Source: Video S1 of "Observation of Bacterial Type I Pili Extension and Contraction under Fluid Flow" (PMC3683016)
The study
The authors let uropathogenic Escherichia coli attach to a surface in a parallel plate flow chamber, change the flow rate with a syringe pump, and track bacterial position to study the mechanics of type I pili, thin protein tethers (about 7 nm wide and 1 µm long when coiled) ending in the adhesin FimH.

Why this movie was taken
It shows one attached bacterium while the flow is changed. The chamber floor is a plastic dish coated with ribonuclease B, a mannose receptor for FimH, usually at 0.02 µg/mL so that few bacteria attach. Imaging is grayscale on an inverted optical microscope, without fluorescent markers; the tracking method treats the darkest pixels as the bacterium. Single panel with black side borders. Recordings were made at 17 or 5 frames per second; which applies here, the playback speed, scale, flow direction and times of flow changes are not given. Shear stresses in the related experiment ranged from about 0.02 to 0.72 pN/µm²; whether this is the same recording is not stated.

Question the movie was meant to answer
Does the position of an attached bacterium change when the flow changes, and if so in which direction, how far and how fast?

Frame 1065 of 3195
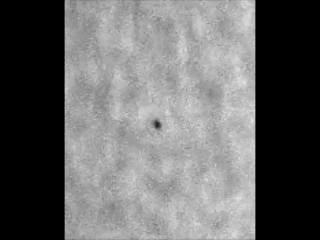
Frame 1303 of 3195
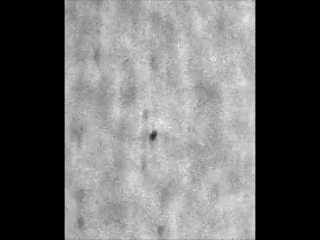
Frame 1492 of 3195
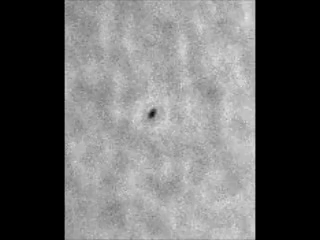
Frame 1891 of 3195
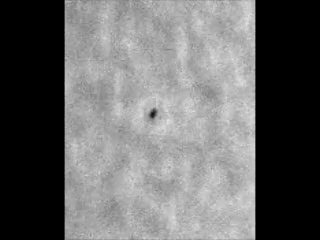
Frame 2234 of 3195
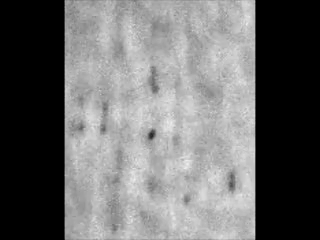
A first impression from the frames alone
The cell has two preferred postures, mirror-image tilts with a sideways offset, and a stepwise fall in drag tends to toggle it out of whichever it is in. Seen in frames: the cell mostly occupies one of two postures. One tilt has the centre on one side of the flow line (frames 1-821, about 1277-2281, 2919-3039). The mirror tilt has the centre about a third of a body length to the other side (913-1095, 2372-2828, 3101-3193). In both staged returns the posture changes at the partial step and again around the later creep, but in opposite orders (first return: original to mirror to original; last return: mirror to original to mirror). The direct return near 2000 shows no switch in the sampled frames. No switch is seen during the long fast-flow holds. Flow rate therefore does not select the posture; unloading seems to release a bistable attachment. Inference: at least two anchoring points on the body, with load passing between them as pili recoil unequally. The notes report the switches but not this toggle-like rule. Only a few switches exist, and some low-flow frames are intermediate.

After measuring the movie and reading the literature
Tethered bacterium hops between two postures at low flow
In one recording, one pili-tethered E. coli cell sat in one of two near mirror-image tilts, changed tilt in 4 of 6 weak-flow periods and in 0 of 5 strong-flow periods, and showed no detectable tendency to change just after the flow was reduced.

What cannot be tested comes first: this is one cell in one movie, with 11 sampled posture switches in about seven bouts. The pili are invisible and the flow order was not randomised.

Tracking all 533 decoded frames confirms two postures. The long axis leans about +29 or -27 degrees to the flow, with centres 4.3 px apart, about 0.83 um. A pasted-cell control recovers both tilts without sign errors. The postures are near mirror images, not exact ones.

The reader's toggle rule is not supported. Matching the axial trace to Figure 1 supplies the shear levels and adds two small reductions the reader missed. Of seven reductions, one is followed by a switch within a second, as chance gives in the weak-flow time. Within 4 s there are four switches, not a clear excess (P 0.37 and, by circular shift, 0.12). Switches at 1111 and 3067 precede their steps, and two excursions precede any unloading.

Flow level matters more, though the evidence is marginal. Switches occur in 4 of 6 weak-flow holds and 0 of 5 strong-flow holds (P = 0.045); ten of 11 fall in weak flow, the other on a flow rise (circular-shift P = 0.029). Tilt jitter is larger in weak flow, although the ranges nearly touch (3.2 and 3.8 degrees). The reader is right that flow level does not select the posture, since both occur at all four levels. My inference is that tension raises a barrier between two attachment postures.

Several results go against a tidy version. Two weak holds had no switch. Hopping was most frequent at 0.062 pN/um2, not at the lowest shear. The rise at 298 did not lock the posture it met; the rise at 2335 did. Strong-flow posture B is one continuous visit.

Why there are two postures is undecided. Two anchors would explain the steady centre lines; but in 11 of 68 weak-flow frames with the B tilt the cell had not moved fully sideways, which fits one off-axis tether and a rolling cell as well.

The paper plots axial position only. Figure 2 prints both tilts without comment, Figures 5B and 6 propose a second pilus for slow coiling, and a drop in Figure 1 near 42 s coincides with the switch at 901. Figure 3 and the remaining supplements add nothing on tilt. Nearest outside work is double-tethered T. cruzi. What is left as new is the posture trace and switch counts for this cell: a modest case of a known kind.

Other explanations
(1) Unloading itself toggles posture: about 10%. For: 2917 follows a step by about 1 s; 4 of 11 switches lie within 4 s of a down-step (circular-shift P = 0.12). Against: 1 of 7 steps within 1 s, as chance; 1111 and 3067 precede their steps; early excursions precede any unloading.
(2) Random switching unrelated to load: about 20%. For: 11 clustered switches; P 0.018-0.045; jitter overlap nearly reached. Against: 0 of 5 strong holds.
For the structure behind the postures (separate question):
(3) Two anchoring points sharing load, about 40%. For: A and B centre lines stay near x 152 and 156 over about 20 px of axial travel; 46 of 68 weak-flow B-tilt frames lie at x>155.5. Against: 11 of 68 lie at x<154.5, i.e. tilt inverted without the full sideways move (121-133, 277-289, 2947-2959); separation shrinks to 0.9 px in 1a and 1.9 px in 4c.
(4) One off-axis tether or tight bundle with the cell rolling over, about 40%. For: near-mirror tilts; intermediate frames rounder than A (aspect 1.37, n=11). Against: offset persists with tether length; aspect differs between postures. Rolling was not seen directly. (3) and (4) are not separated here.
(5) Tracking, drift, compression, passing cells: below 3%; passing cells touch a few frames such as 283 and 295, so the 277-301 excursion is the weakest.
(6) Active motility: about 5%, not testable.

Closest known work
Nearest: PMC3683016 (opened, source): same cell; both tilts printed in Fig 2, second pilus proposed from slow coiling. New here: the tilt and sideways traces, their two states, and switch counts by flow level.
PMC10032539 (passages opened): T. cruzi on one or two nanotubules under flow; multiple tethers reduce movement, tether relocation changes body shape. Same idea of attachment geometry setting posture; different organism and tether, and no two-posture hopping in the passages read.
PMC5491521 (passages opened; abstract): detaching and re-attaching multiple tethers in cocci with flow arrested; no postures or load dependence in those passages.
PMC6787227 (passages opened): simulated type IV pili rods re-orienting in flow with pilus release; motor-driven.
PMC6581867 (passages opened): Caulobacter posture in flow set by pilus retraction.
PMC4256016 (abstract; opened in a check, no match for my words): yielding tethers in E. coli adhesion.
Nine searches; none returned two-posture hopping of a fimbriated cell. Searches cover open titles and abstracts only.

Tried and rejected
Switches locked to unloading: no excess at 1, 2 or 4 s for five tilt thresholds nor by circular shift. Flow level selecting posture: both postures occur at all four shear levels. Drift and tracker bias. Axial length as a posture mark: B is 1.1 px further downstream in strong flow, 1.2 px upstream in the first 0.062 hold, 0 px different in the second. Lateral drag on a tilted rod with fixed anchor: A's x hardly changes with y (slope 0.016), but B's slope is -0.043 and the separation is smaller in 1a and 4c, so not fully excluded. Strict lock-in at up-steps: failed at 298, held at 2335, uninformative at 1393.

